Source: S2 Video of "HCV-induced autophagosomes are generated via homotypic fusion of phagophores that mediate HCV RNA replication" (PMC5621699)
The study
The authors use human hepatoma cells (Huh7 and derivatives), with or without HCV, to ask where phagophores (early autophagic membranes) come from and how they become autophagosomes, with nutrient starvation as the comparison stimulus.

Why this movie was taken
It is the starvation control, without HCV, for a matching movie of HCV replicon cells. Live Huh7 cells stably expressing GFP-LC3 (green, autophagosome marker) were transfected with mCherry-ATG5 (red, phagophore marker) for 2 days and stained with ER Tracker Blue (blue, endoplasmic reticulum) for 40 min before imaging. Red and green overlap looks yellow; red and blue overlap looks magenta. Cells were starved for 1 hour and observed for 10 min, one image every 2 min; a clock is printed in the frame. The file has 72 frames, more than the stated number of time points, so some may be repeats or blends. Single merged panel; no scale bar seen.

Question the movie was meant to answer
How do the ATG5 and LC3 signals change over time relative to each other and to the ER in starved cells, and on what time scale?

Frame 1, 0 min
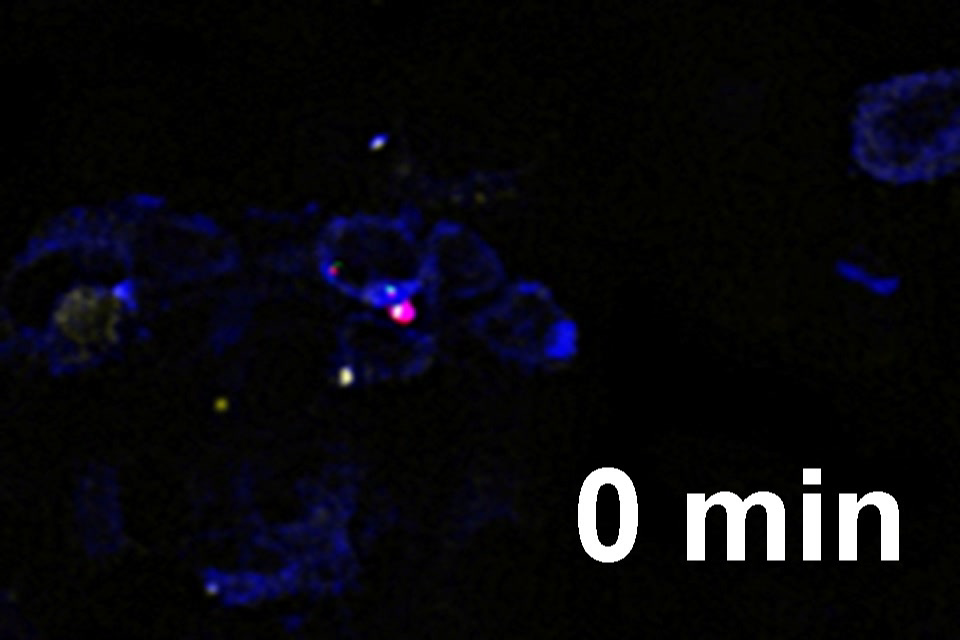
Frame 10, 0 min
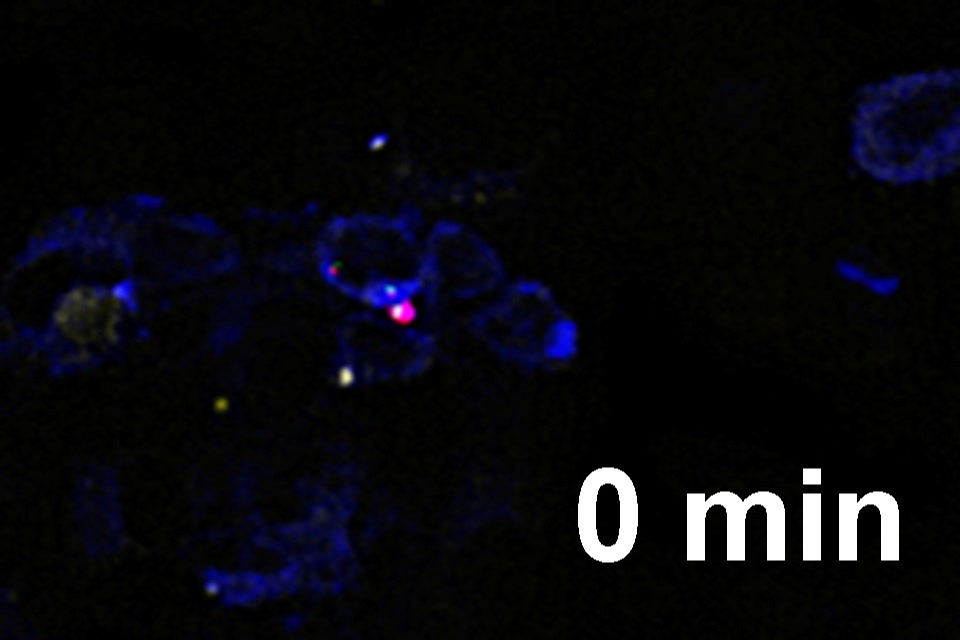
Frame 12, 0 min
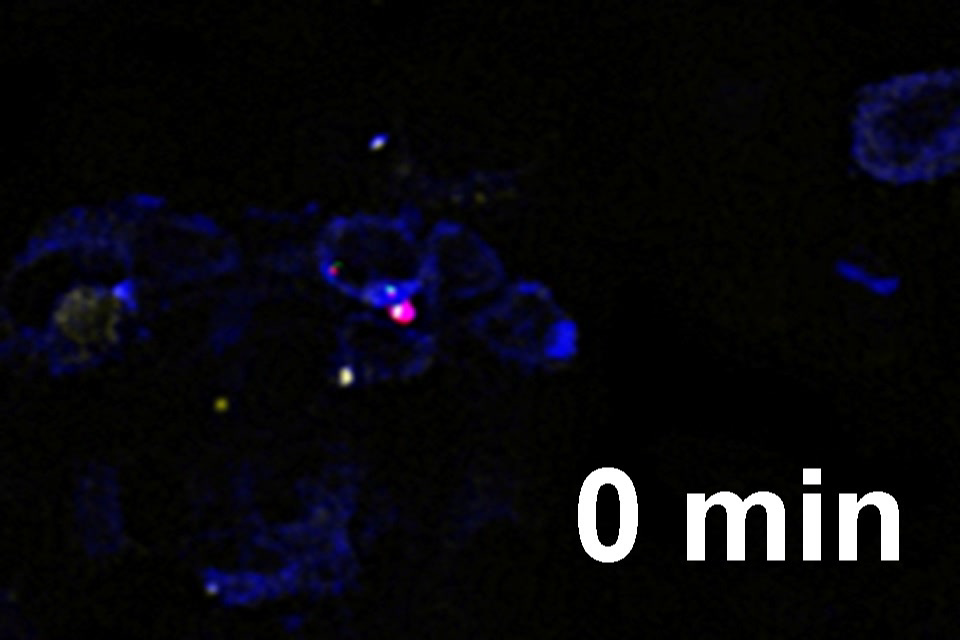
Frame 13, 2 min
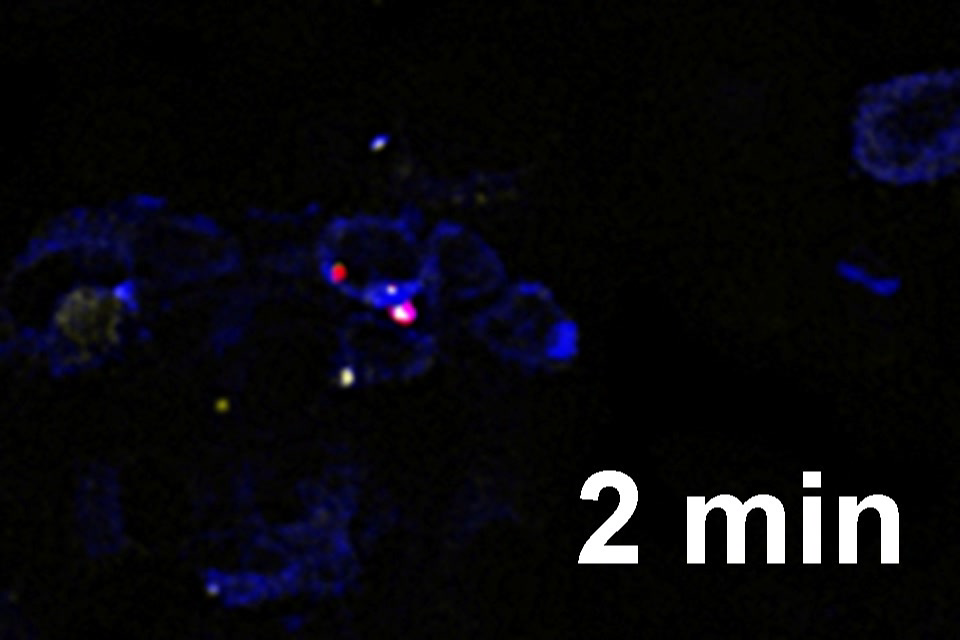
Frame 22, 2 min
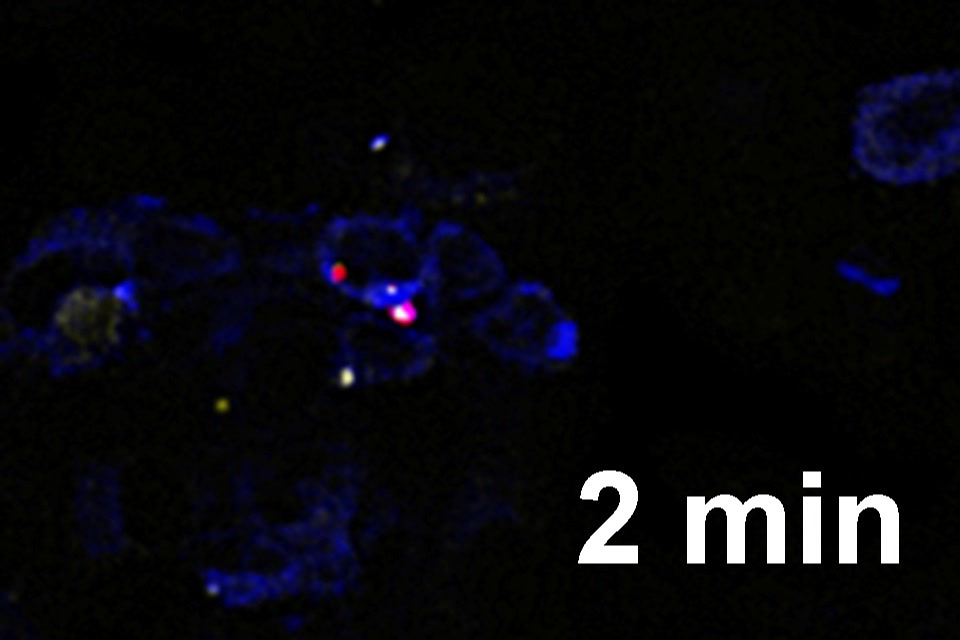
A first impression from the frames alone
Everything except three neighbouring sites is the same picture at every time point. Seen: over 10 min of clock time the ER network, isolated two-marker puncta and dim haze do not change in position or brightness, and the notes record that the background grain also repeats. Only the ATG5 and LC3 signals at three sites differ. Known: ER in live cells remodels within seconds, and camera noise is independent between exposures. Inference: the surroundings at later time points are probably not independent recordings. A display step that held or reused one background, or heavy temporal filtering, could do this; the frames cannot say which. The still ER and quiet puncta therefore cannot be used biologically, and overlap of LC3 with ER at late times may compare a new LC3 position with an old ER image.

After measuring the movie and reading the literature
Movie reuses one background; only puncta change
In this "live" movie of starved cells everything but three neighbouring spots, down to the background grain, is the same picture at five of six time points (and very probably the first as well), and the companion movie repeats two of its ER pictures, so neither can show how the ER moves and the timing of the spots needs the raw data.

The movie was meant to show how ATG5 and LC3 puncta behave against the endoplasmic reticulum in starved cells. The first reader noticed that nothing but three sites changes. That is confirmed. The cause cannot be tested without raw channels.

The file is six stills held for twelve frames each. From 2 to 10 min, at least 291 of 293-294 background tiles repeat their red grain, and green does the same. In blue, all 109 tiles with real ER texture repeat; the darkest blue tiles mostly do not, because their signal is below one grey level. The ER residual excludes common motion above about a quarter pixel. The 0-min still is offset by 0.3-0.4 pixel with its clock 3 pixels away; its identity is likely but weaker.

The companion HCV movie is the control. Different ER exposures share grain in 0-4 of 92-98 tiles, so the test recognises independent pictures. Yet S1 holds only three ER exposures for six times: 0, 16 and 40 min share one, 8 and 32 min another. Out-of-order repeats, and LC3 signal falling from about 250 to below 10 in one step beside unchanged grain, argue against temporal filtering. One ER snapshot merged with real marker series would not repeat the red and green grain.

Against a perfect copy: grain correlation is 0.90. Strong JPEG recompression of one still gives 0.89, mild gives 0.96-0.98; about 10% independent grain would also fit.

At the sites, blue stays fixed and red barely changes after 4 min. At 6 min LC3 and ATG5 puncta share one outline at two of three sites; saturation or bleed-through may contribute.

Fig. 4B disagrees with the movies. Starved panels lose and gain isolated puncta that are constant in S2. The 0' replicon panel has a green punctum that S1 lacks, where S1 has a nearly uniform patch. At least one published version was changed locally.

The passages read name no processing step that explains this. Living ER rearranges continually. Reused image regions are a known class of problem.

Conclusion: an artefact of image assembly. Seen: reused surroundings in S2 and reused ER in S1, two of two movies. Inferred: composite frames. Untested: how and why; these files say nothing about intent. The still ER, quiet puncta and late LC3-ER overlap should not be used biologically. The claimed timing, under 10 against 30 min, is not refuted, but these movies cannot support it without raw data.

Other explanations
1. Heavy temporal filtering: about 0.01. For: repeats grain, and a 10% independent remainder would fit r 0.90. Against: green goes 250 to <10 between adjacent time points; S1 repeats are non-consecutive.
2. Only ER acquired once and merged with true ATG5/LC3 series: about 0.1 for S2. For: explains static blue. Against: red and green grain repeats in at least 291 of 293-294 tiles (292 of 292 in some pairs) and isolated puncta are constant. S1's order A,B,A,C,B,A does not fit a single snapshot.
3. Fixed-pattern camera, deconvolution or compression grain: about 0.02. Against: S1's different exposures do not share it (0-4 tiles per pair) and it cannot hold the ER and puncta still. Caveat: S1 may have had other settings and looks differently processed.
4. Immobile (dead, fixed, chilled) cells, newly imaged: <0.01. For: no ER motion. Against: new exposures bring new grain.
5. Codec holding: explains the 12-frame repeats only.

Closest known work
PMC4941872 (opened), survey of inappropriate image duplication: nearest. Same: repeated image regions with locally changed parts, its "duplication with alteration" and "patching" class. Differs: papers screened for photographic figures, mainly blots. New here: only this instance, in 2 of 2 movies of one paper; the kind of problem is known.
PMC8355327 (opened) and PMC6314542 (opened): living ER rearranges continually; same organelle, opposite of a frozen ER; other cell types, finer resolution.
PMC3528773 (opened): GFP-LC3 with an ER marker in live cells; nothing on reused background in the passages read.
PMC3171170 (abstract only): phagophore precursor fusion, biological background. PMC7849301 (abstract only): image mishandling in general.
None found discusses PMC5621699's movies.

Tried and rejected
Patch registration as a motion limit: dropped, it read 0.12 px for an injected 0.5 px; replaced by injected-shift residuals. First whole-field statistics included the clock; redone. S1 8-min red reused as 32-min green: dim-pixel r 0.585, third of 66 pairs, median 0.22; suggestive only. S1 red = green at 16 and 24 min (0.79, 0.78): bleed-through or shared compression not excluded. S2 red-green background match (r 0.965): same caveat. Erasure marks at S2 sites: texture there could be compression; not claimed.

